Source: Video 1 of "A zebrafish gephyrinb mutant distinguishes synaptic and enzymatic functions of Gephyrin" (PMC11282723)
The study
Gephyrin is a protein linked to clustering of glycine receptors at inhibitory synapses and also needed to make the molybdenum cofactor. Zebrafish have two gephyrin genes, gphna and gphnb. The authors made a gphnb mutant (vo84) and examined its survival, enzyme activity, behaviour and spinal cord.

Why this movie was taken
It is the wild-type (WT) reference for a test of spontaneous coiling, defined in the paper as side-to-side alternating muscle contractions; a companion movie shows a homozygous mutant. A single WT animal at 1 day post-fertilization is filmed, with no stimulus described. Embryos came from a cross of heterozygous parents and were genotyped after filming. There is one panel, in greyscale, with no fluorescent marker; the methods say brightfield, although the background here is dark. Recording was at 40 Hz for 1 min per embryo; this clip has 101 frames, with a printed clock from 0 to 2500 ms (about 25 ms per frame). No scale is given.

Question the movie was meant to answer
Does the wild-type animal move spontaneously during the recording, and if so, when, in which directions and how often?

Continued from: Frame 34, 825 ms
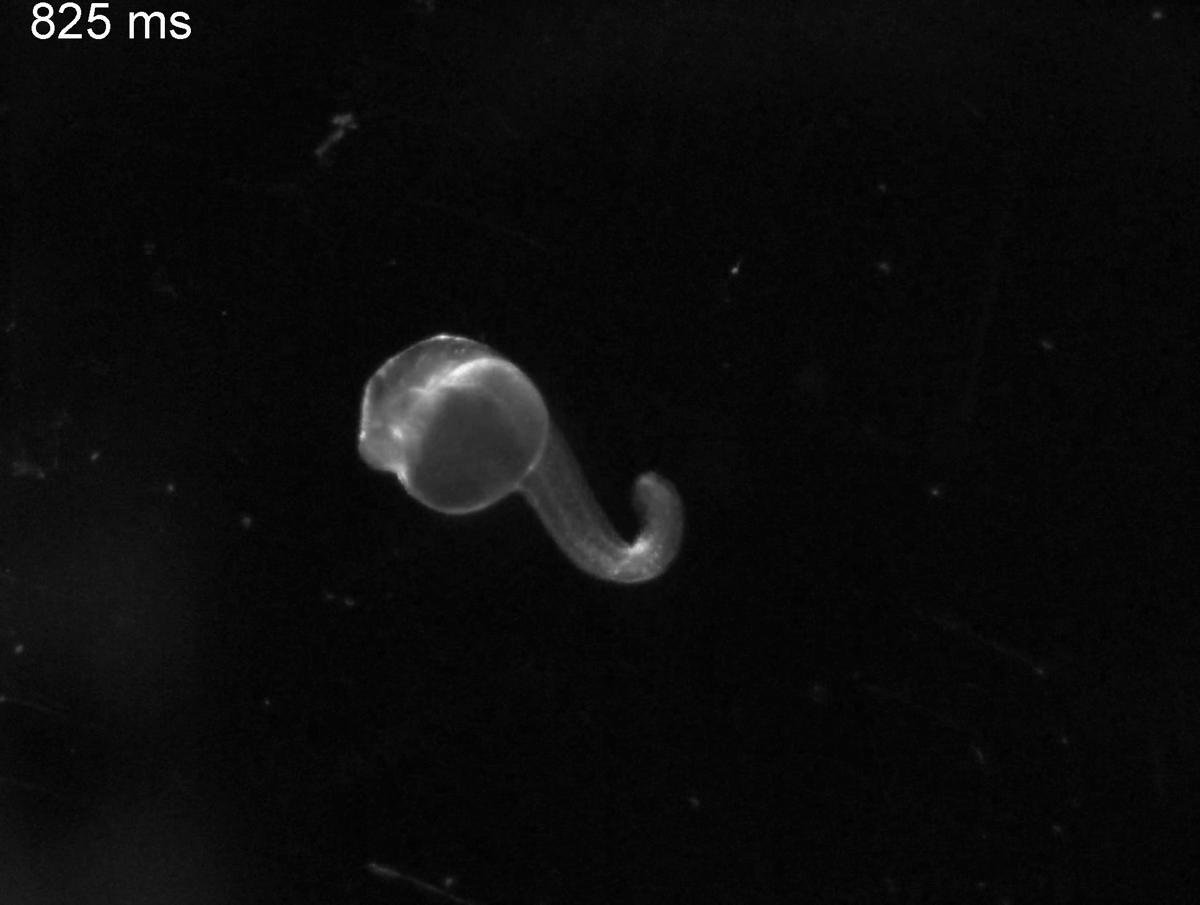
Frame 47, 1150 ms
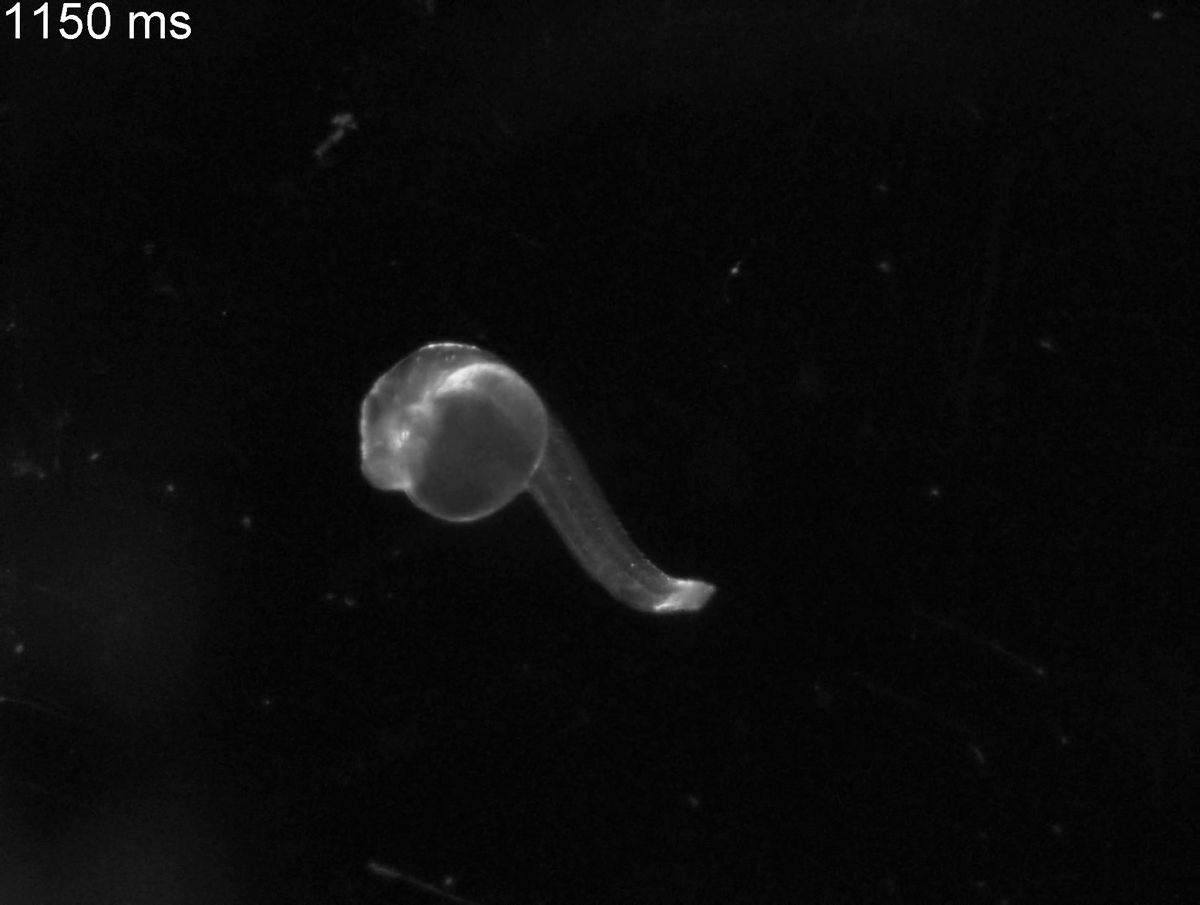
The first coil is almost spent: the hook in the last part of the tail opens until the tip points away from the yolk, leaving only a short bend to the same side. The trunk ahead of it barely changes, so the final unbending is confined to the tail end, as expected if release runs from front to back.

The tip covers most of its distance before about 1000 ms and then creeps, at less than a tenth of the yolk's width per 25 ms and falling. That slowing fits muscle whose drive has faded, with elastic recoil weakening against water drag as the body nears its resting shape. A strong contraction of the opposite flank would probably have sped the tail up or carried it past straight, and neither happens.

The tail end looks short and folded, with a bright crease facing us and the tip overlapping the trunk in front, so it probably points partly toward the viewer. The concave side of the coil is then the flank now facing us, the one that faced away at the start, as the belly-side view during the wrap also suggested. Relaxation has already outlasted the closing swing severalfold. No opposite coil has begun, so alternation remains untested.

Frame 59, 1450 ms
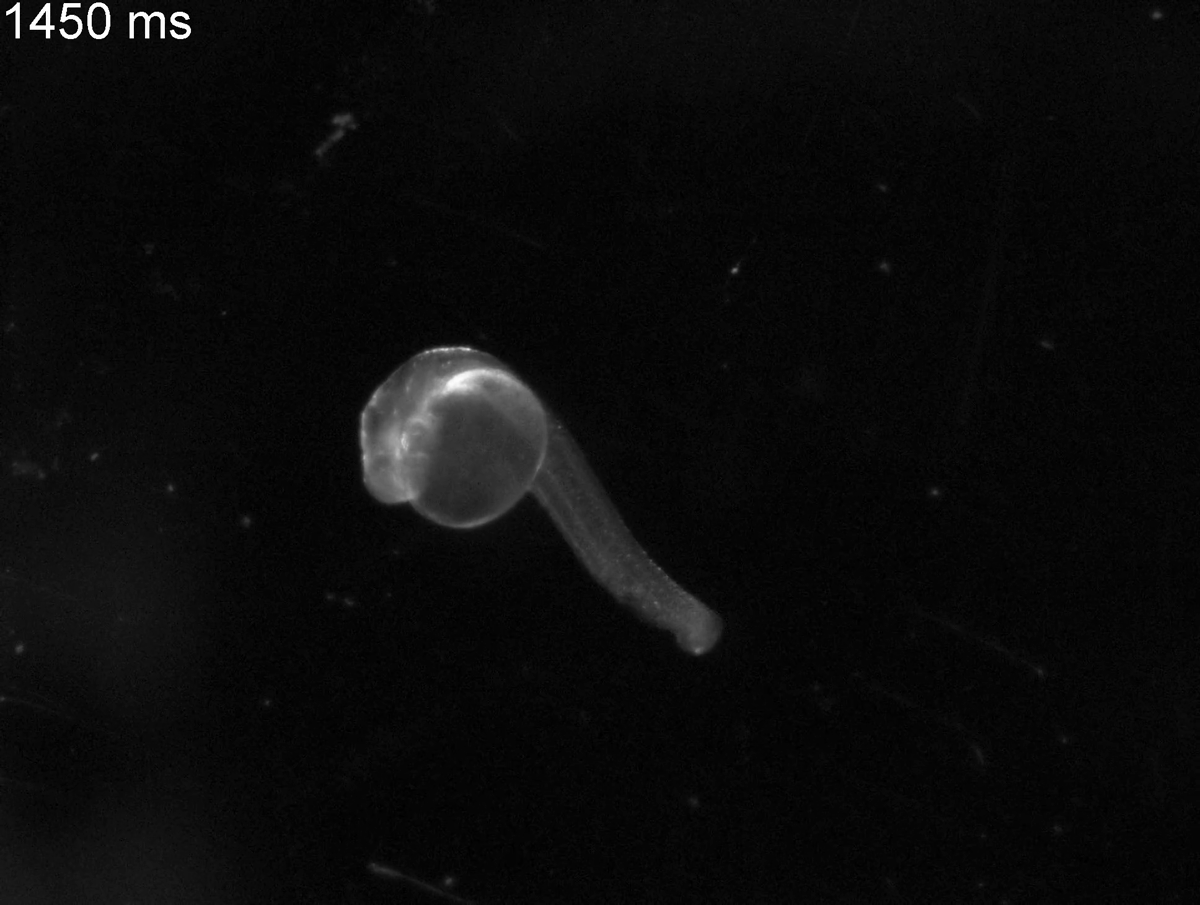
The embryo is still unwinding toward rest: the remaining bend at the tail end opens out, and trunk and tail now form a nearly straight line in this view. The folded tip broadens into a blunt end and moves slowly past the trunk's axis, so it now leans slightly toward the yolk's side. This lean could be the gentle ventral curve seen before the coil coming back into view, or a very weak bend the other way. Its slow, even pace, with no jerk and little bending of the anterior trunk, favours passive recoil over a new burst of motor drive. The blunt, foreshortened tail end probably still tips toward the viewer, so some of the first bend remains.

The head and yolk also turn slightly and steadily. The axis now runs head to tail around the yolk in the opposite sense to that before the coil, so the body is turning onto its other flank, not returning to the first.

The motor neurons are probably quiet between depolarizations. No clear opposite coil has occurred, so alternation remains untested.

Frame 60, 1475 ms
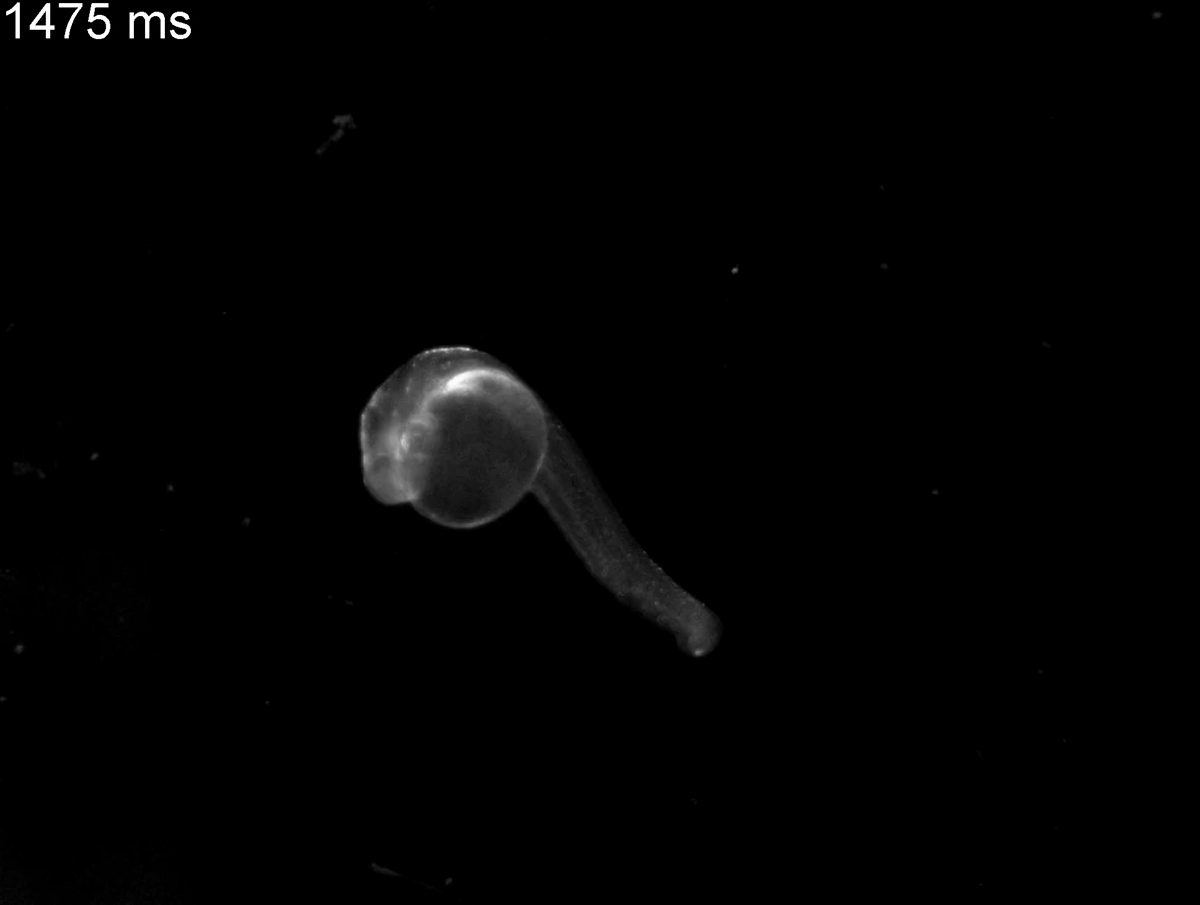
No new contraction starts: head, yolk, trunk and tail tip keep nearly the same outline over this 25 ms step. During the first coil, a step of the same length carried the tail visibly toward the head, so a comparable burst of motor drive would probably show here. The dimming affects the debris and background as well as the embryo, so it does not report a change in the tissue.

This stillness is not yet proof of rest. Just before, the tail end was still advancing by only about 2% of the yolk's width per step, a creep too slow to see in one dimmed frame, so elastic recoil probably continues. The motor neurons are probably still quiet between depolarizations, though weak activity that fails to move the body cannot be excluded. The tail end keeps its slight lean toward the yolk's side, which gives no support to an opposite bend in progress. Alternation remains untested.

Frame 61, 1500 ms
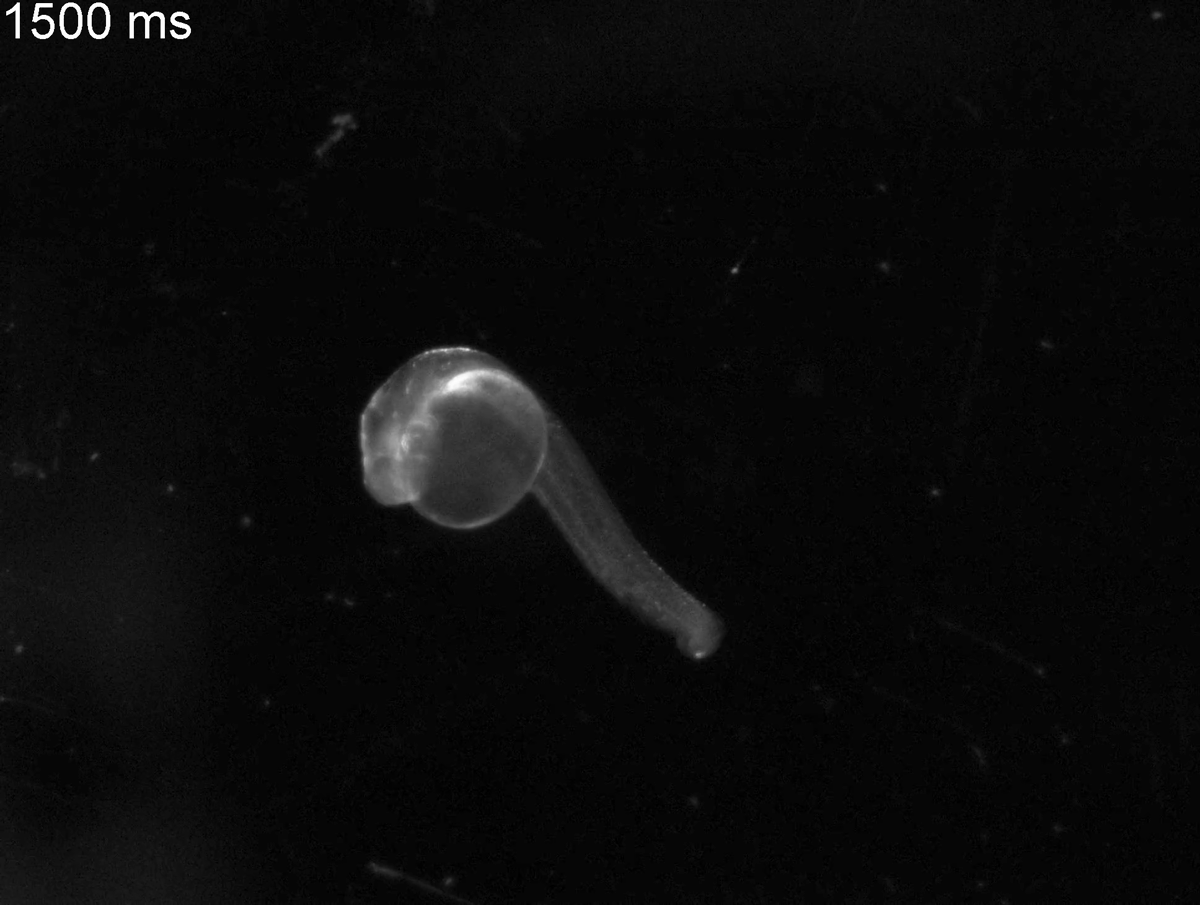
The embryo continues its slow unwinding with no new contraction: over the last two steps the tail end has moved on by about 2 to 3% of the yolk's width, while the trunk holds still. Its fuller edge is therefore partly real movement, although the whole scene has also brightened again, which confirms that the earlier dimming was not a change in the tissue.

The tail creeps at much the same slow pace as before the dimming, as expected if elastic recoil is still working against water drag and the motor neurons are between depolarizations. The tail end keeps its lean toward the yolk's side and extends smoothly, which favours a resting curve coming into view over a weak opposite bend. So far the animal has made one clear coil, and alternation remains untested.

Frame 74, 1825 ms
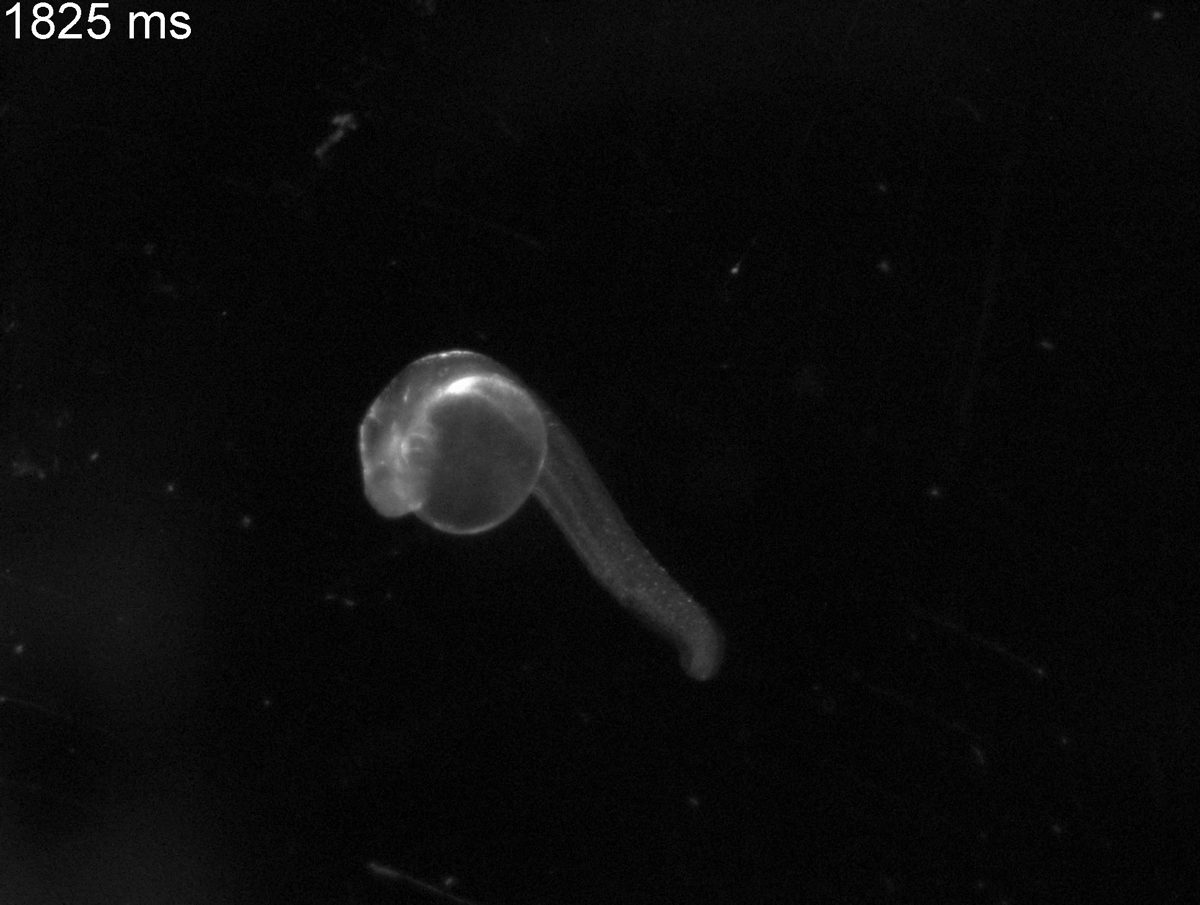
The embryo is still unwinding very slowly: the tail end unfolds from a blunt, foreshortened stub into a longer, rounded tip that curves toward the yolk's side. The tip extends by about an eighth of the yolk's width in all, with smaller gains toward the end, while the anterior trunk barely moves. Recoil at this pace hardly shows over 25 ms but adds up clearly over 300 ms.

The head and yolk also turn slightly, and the lengthwise texture of the trunk becomes clearer, so the body is probably rolling further onto the flank opposite the one it rested on at first. As it does so, the curved tip comes to resemble the gentle ventral curve seen before the coil. This favours a resting shape coming into view over a weak opposite bend, though roll makes the two hard to separate.

No fast swing occurs, so the motor neurons are probably still between depolarizations while elastic tissue restores posture against water drag. The count remains one coil, and alternation is untested.

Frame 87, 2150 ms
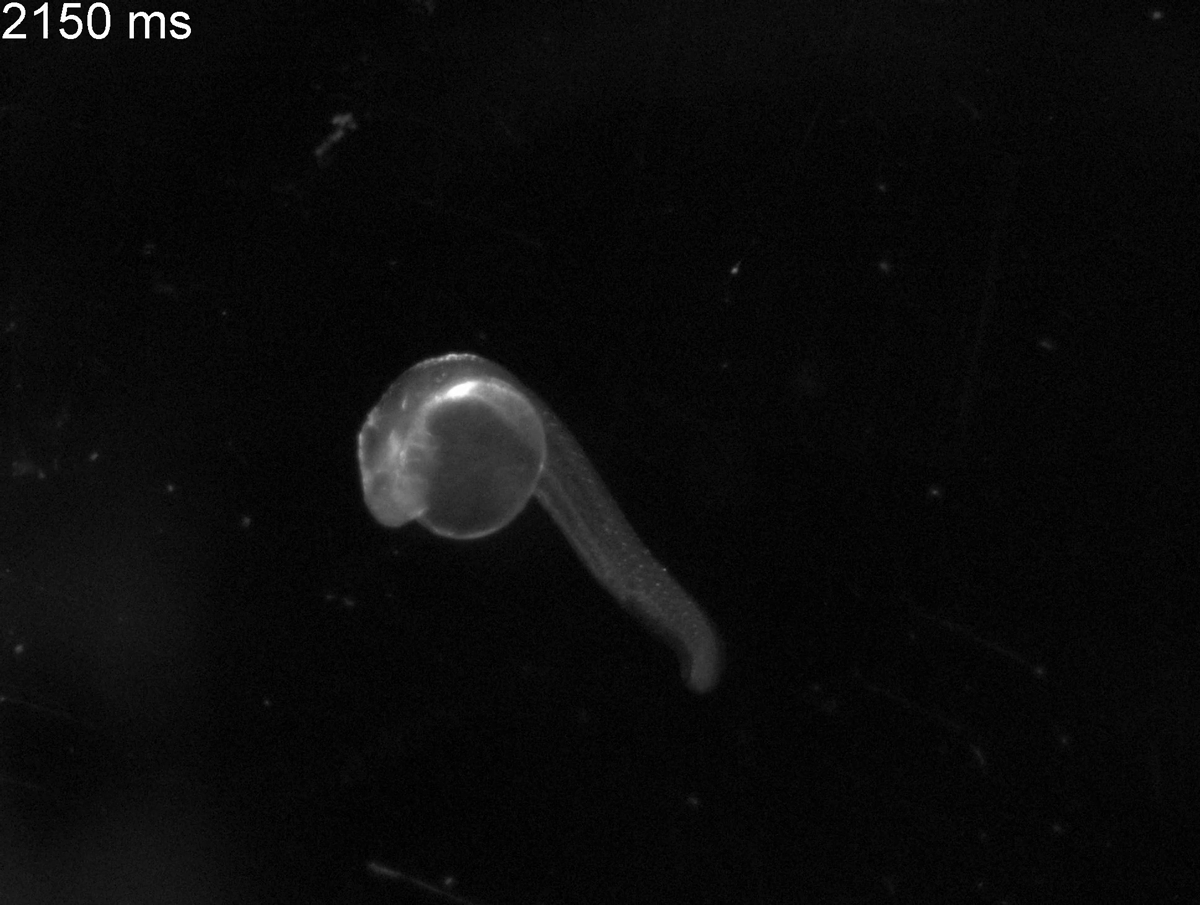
The embryo is still settling from its first coil, now by a creep too slow to see from one 25 ms step to the next. The tail tip lengthens a little more, by about 7% of the yolk's width over 325 ms, and keeps its curve toward the yolk's side, while the trunk ahead of it hardly changes. The front of the head shifts by a similar amount the same way as the tail tip, rather than turning against it as it did during the coil. This fits the whole body rolling onto its new flank better than new bending, and supports reading the tail curve as resting posture.

The motor neurons are probably still silent between depolarizations, leaving passive recoil and perhaps gravity on the heavy yolk to finish the turn. Recovery has now taken well over a second, against roughly 200 ms for the closing swing, as expected if muscle power closes the coil and passive forces mostly open it. The count stays at one coil, and alternation is untested.

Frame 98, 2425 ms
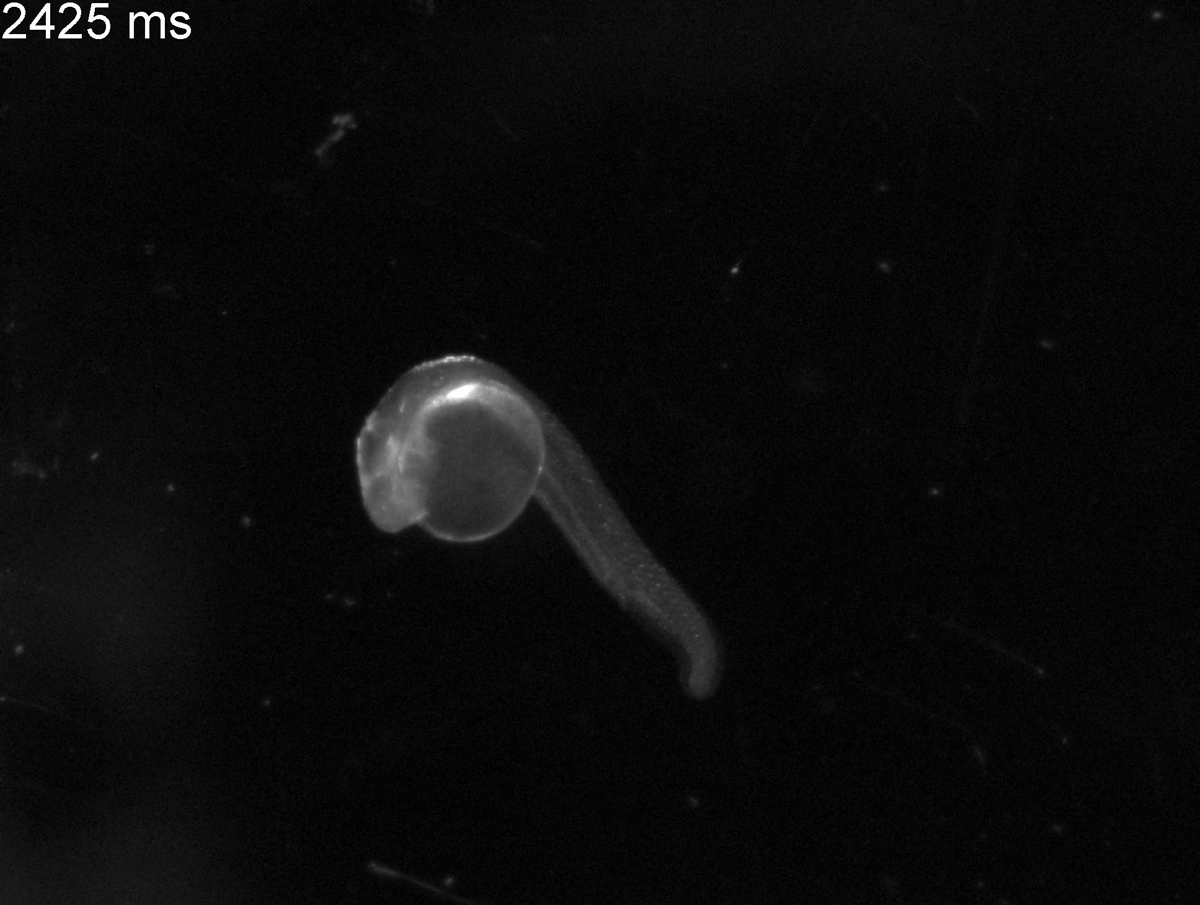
The embryo is essentially back at rest, and no second coil begins. Head, yolk and tail tip all creep slightly the same way, by a few percent of the yolk's width at most, and the tail curve hardly changes. A shared shift like this fits the whole body settling or finishing its roll onto its flank better than any muscle bending the trunk. The lengthwise texture of the trunk also stays clear, as expected if the flank now faces us.

The motor neurons are probably still silent between depolarizations, although activity too weak to move the body would not show. In other work, spontaneous coiling peaks several hours before 1 day and then becomes less frequent, so a quiet gap of seconds would be normal here. This stretch of about 2.4 s has captured one strong coil and its slow recovery. It shows that the wild-type animal moves spontaneously, but gives neither a reliable rate nor a test of side-to-side alternation, which would need the next coil.

